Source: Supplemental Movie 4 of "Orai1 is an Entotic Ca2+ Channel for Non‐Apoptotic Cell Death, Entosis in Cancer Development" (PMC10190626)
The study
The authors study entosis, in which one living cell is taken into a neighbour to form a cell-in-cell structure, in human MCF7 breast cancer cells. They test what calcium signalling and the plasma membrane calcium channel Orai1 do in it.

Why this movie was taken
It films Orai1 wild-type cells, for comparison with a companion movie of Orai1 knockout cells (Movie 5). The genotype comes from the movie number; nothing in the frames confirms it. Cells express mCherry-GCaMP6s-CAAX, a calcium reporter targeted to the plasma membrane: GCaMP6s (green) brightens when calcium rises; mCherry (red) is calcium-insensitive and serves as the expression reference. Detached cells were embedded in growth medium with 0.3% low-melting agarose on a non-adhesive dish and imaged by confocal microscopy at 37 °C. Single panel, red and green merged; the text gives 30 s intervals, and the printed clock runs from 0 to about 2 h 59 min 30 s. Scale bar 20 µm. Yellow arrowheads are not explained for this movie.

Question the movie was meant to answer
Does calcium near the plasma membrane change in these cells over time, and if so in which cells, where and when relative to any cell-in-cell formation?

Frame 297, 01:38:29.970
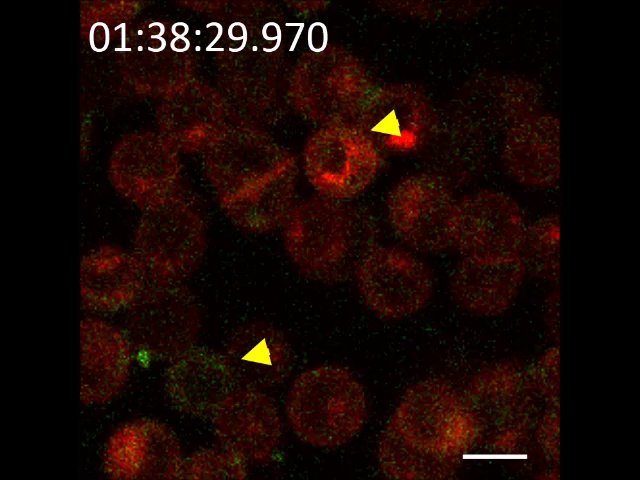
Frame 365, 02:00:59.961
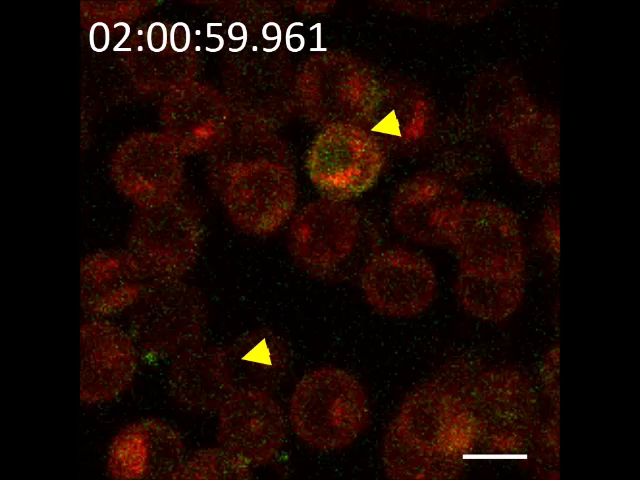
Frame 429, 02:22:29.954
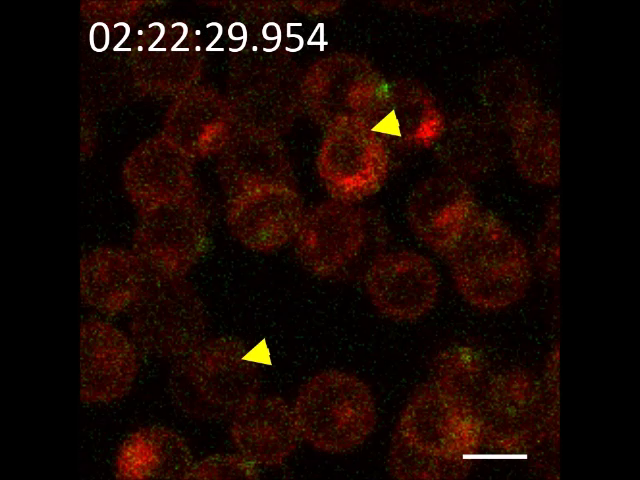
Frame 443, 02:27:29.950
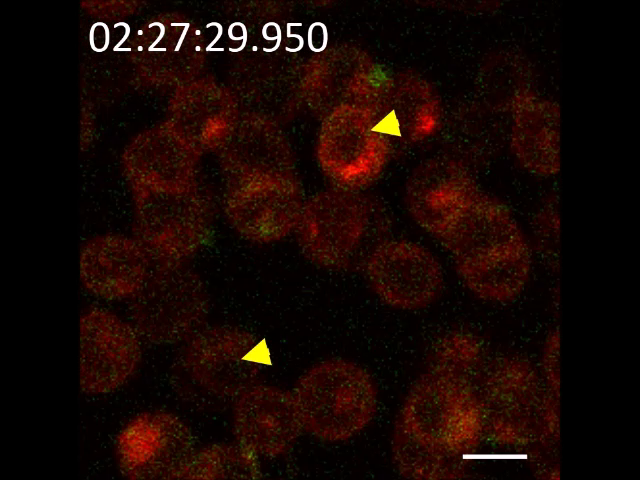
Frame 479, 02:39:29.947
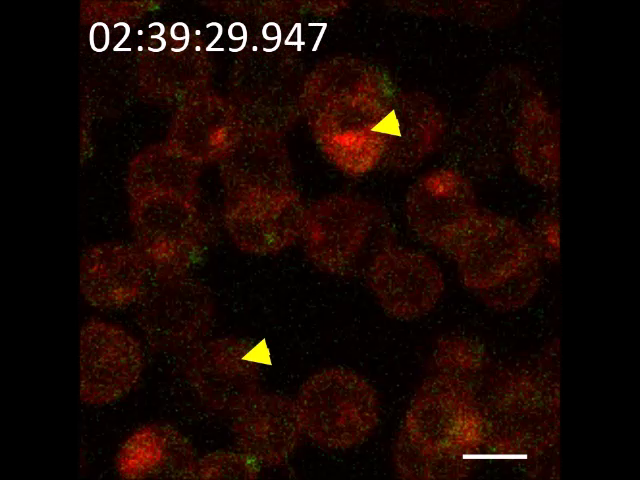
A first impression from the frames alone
The future invader polarises its interior long before it moves: two inclusions become one rear crescent and the nucleus faces the host. Seen: at the start two mCherry-rich inclusions lie on opposite sides of the dark space. By about 01:37 they form a continuous arc, by about 02:02 a crescent at the end away from the upper neighbour, and by 02:38 a compact mass, with the dark space toward the host. The rear arrangement precedes elongation (about 02:18) and the fast advance (after 02:37). Inference: an internal front–rear axis may be set tens of minutes before invasion, while the cell is still pulsing. Whole-cell rotation can move the inclusions, but does not easily explain two bodies joining unless they are parts of one structure seen in different planes.

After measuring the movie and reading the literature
Invading cell lines up its insides before entering
In two of three measured pairs, bright internal material in the invading cancer cell came to lie on the side away from its neighbour, with the probable nucleus toward it, about 40 to 50 minutes before the cell changed shape or bulged in; whether the insides rearranged or the whole cell turned is not known.

In entosis one living cell pushes into another. The reader proposed that the upper-arrow cell in Movie 4 arranges its interior front to back well before it invades. What decides this, three-dimensional stacks with organelle markers and blind scoring of all touching pairs, cannot be done on these files. The order of events in one plane can be measured, and it is there.

For 35 min two bright mCherry bodies flank a narrow dark, probably nuclear, slot without alignment to the host (median 76 degrees). Near 48 min the slot becomes rounder and shifts toward the host. The bright material lies behind, beyond 150 degrees, from 95.5 min and forms a compact rear crescent from 117.5 min. The cell elongates at 136.5 min and closes on the host after 144 min, while green pulses continue. The lead is about 41 min for direction and 19 min for the crescent.

The two bodies do not simply join. A bridge appears near 97 min, yet two peaks last to about 135 min; the lower shifts and strengthens while the upper fades.

The early turn was found in 2 of 3 measured pairs. A second Movie 4 invader has its nucleus-to-inclusion axis at 93-121 degrees until 74 min and 160-179 degrees from 94 min, before bulging at about 146 min; outlines were placed by hand and the inclusion dims at the turn. The third pair, Movie 2, goes against the timing: its axis fluctuates between 75 and 145 degrees while partly engulfed and reaches 167 only late. By eye, Movie 1's invader is already arranged this way in its first frame, and Movie 3 is not clearly rear-loaded. Two further Movie 4 pairs were not measured. Two other cells hold or drift in angle slowly without known invasion, so chance remains possible.

My reading: in these two pairs the axis aligned with the host before entry (about 70%). Whether the contents rearranged or the whole cell turned is undecided; only in-plane turning is excluded. That the bodies are Golgi or recycling membranes is inference. Steering and partner choice are untested.

The source paper uses this movie for calcium (Fig. 3F,G) and reports polarised calcium and Orai1, not organelles, in what I read. The nearest known result is a polarised actin-myosin rear in invaders (PMC4091095). What may be new is the earlier turn of the internal layout, in two pairs: a modest case of cell polarity.

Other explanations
1. Whole-cell tilt of a rigid cup- or C-shaped organelle seen in one plane (about 45%). For: slot-to-round change at 40-50 min, transient bridge at 97 min, upper lobe fading, lobe separation about 138-180 deg until 121 min. Against: only pure in-plane rotation is excluded (separation 93-111 deg at 128-135 min, then one lobe). Needs z-stacks. If right, the axis still aligns, but by turning.
2. Passive consequence of contact drawing the nucleus forward (about 30%, compatible with either). Cells touch or nearly touch early; not testable here.
3. Chance orientation (about 25%). A position >150 deg has about 1/6 chance per pair if angles were uniform (arithmetic); the two pairs were chosen after the event. Two WT cells not followed as invaders: one holds near 10-20 deg for about 100 min, the other drifts over 100 deg, so slow drift and long holding occur without known invasion. No blind null was run.
4. Bleaching, drift, splice or saturation (<5%): angles are relative to the cells, repeats removed, inclusion signal persists.

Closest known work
Nearest opened: PMC4091095 (passages): MCF10A invaders form an actin-rich uropod-like rear with mDia1, PDZ-RhoGEF, LPAR2 and pMLC. Same: the invader has a front and a rear. Differs: cortical proteins during invasion; no timing of nucleus or endomembranes before entry in the passages read. What is left as new: internal layout turning before shape change, in two pairs. PMC10190626 (source, opened): Orai1 goes to the distal side late. PMC5624876 (opened, passages): Golgi and microtubules of the OUTER cell needed for internalisation in MCF7/A431. PMC6373915 (opened, passages): nucleus-Golgi vector as a polarity measure in fibroblasts, Golgi toward the leading edge; reversed here if the bodies are Golgi. PMC12058119 (not opened): Golgi reorientation in migration. Nucleus-first amoeboid migration of leukocytes is a lead from memory, not checked.

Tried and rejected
First segmentation clipped the rear of the elongating cell and a second run gave no output; replaced by a check. Clean fusion of two inclusions: rejected as stated. Pure in-plane rotation: rejected by changing lobe separation. A general rule that rear position precedes engulfment: rejected by Movie 2, unsupported by Movie 3. Orai1 dependence: not tested, no clean pair measured in Movie 5. Not run: centre and right pairs of Movie 4, a blind null over all touching pairs. Searches for organelle polarity in entosis found no direct report.

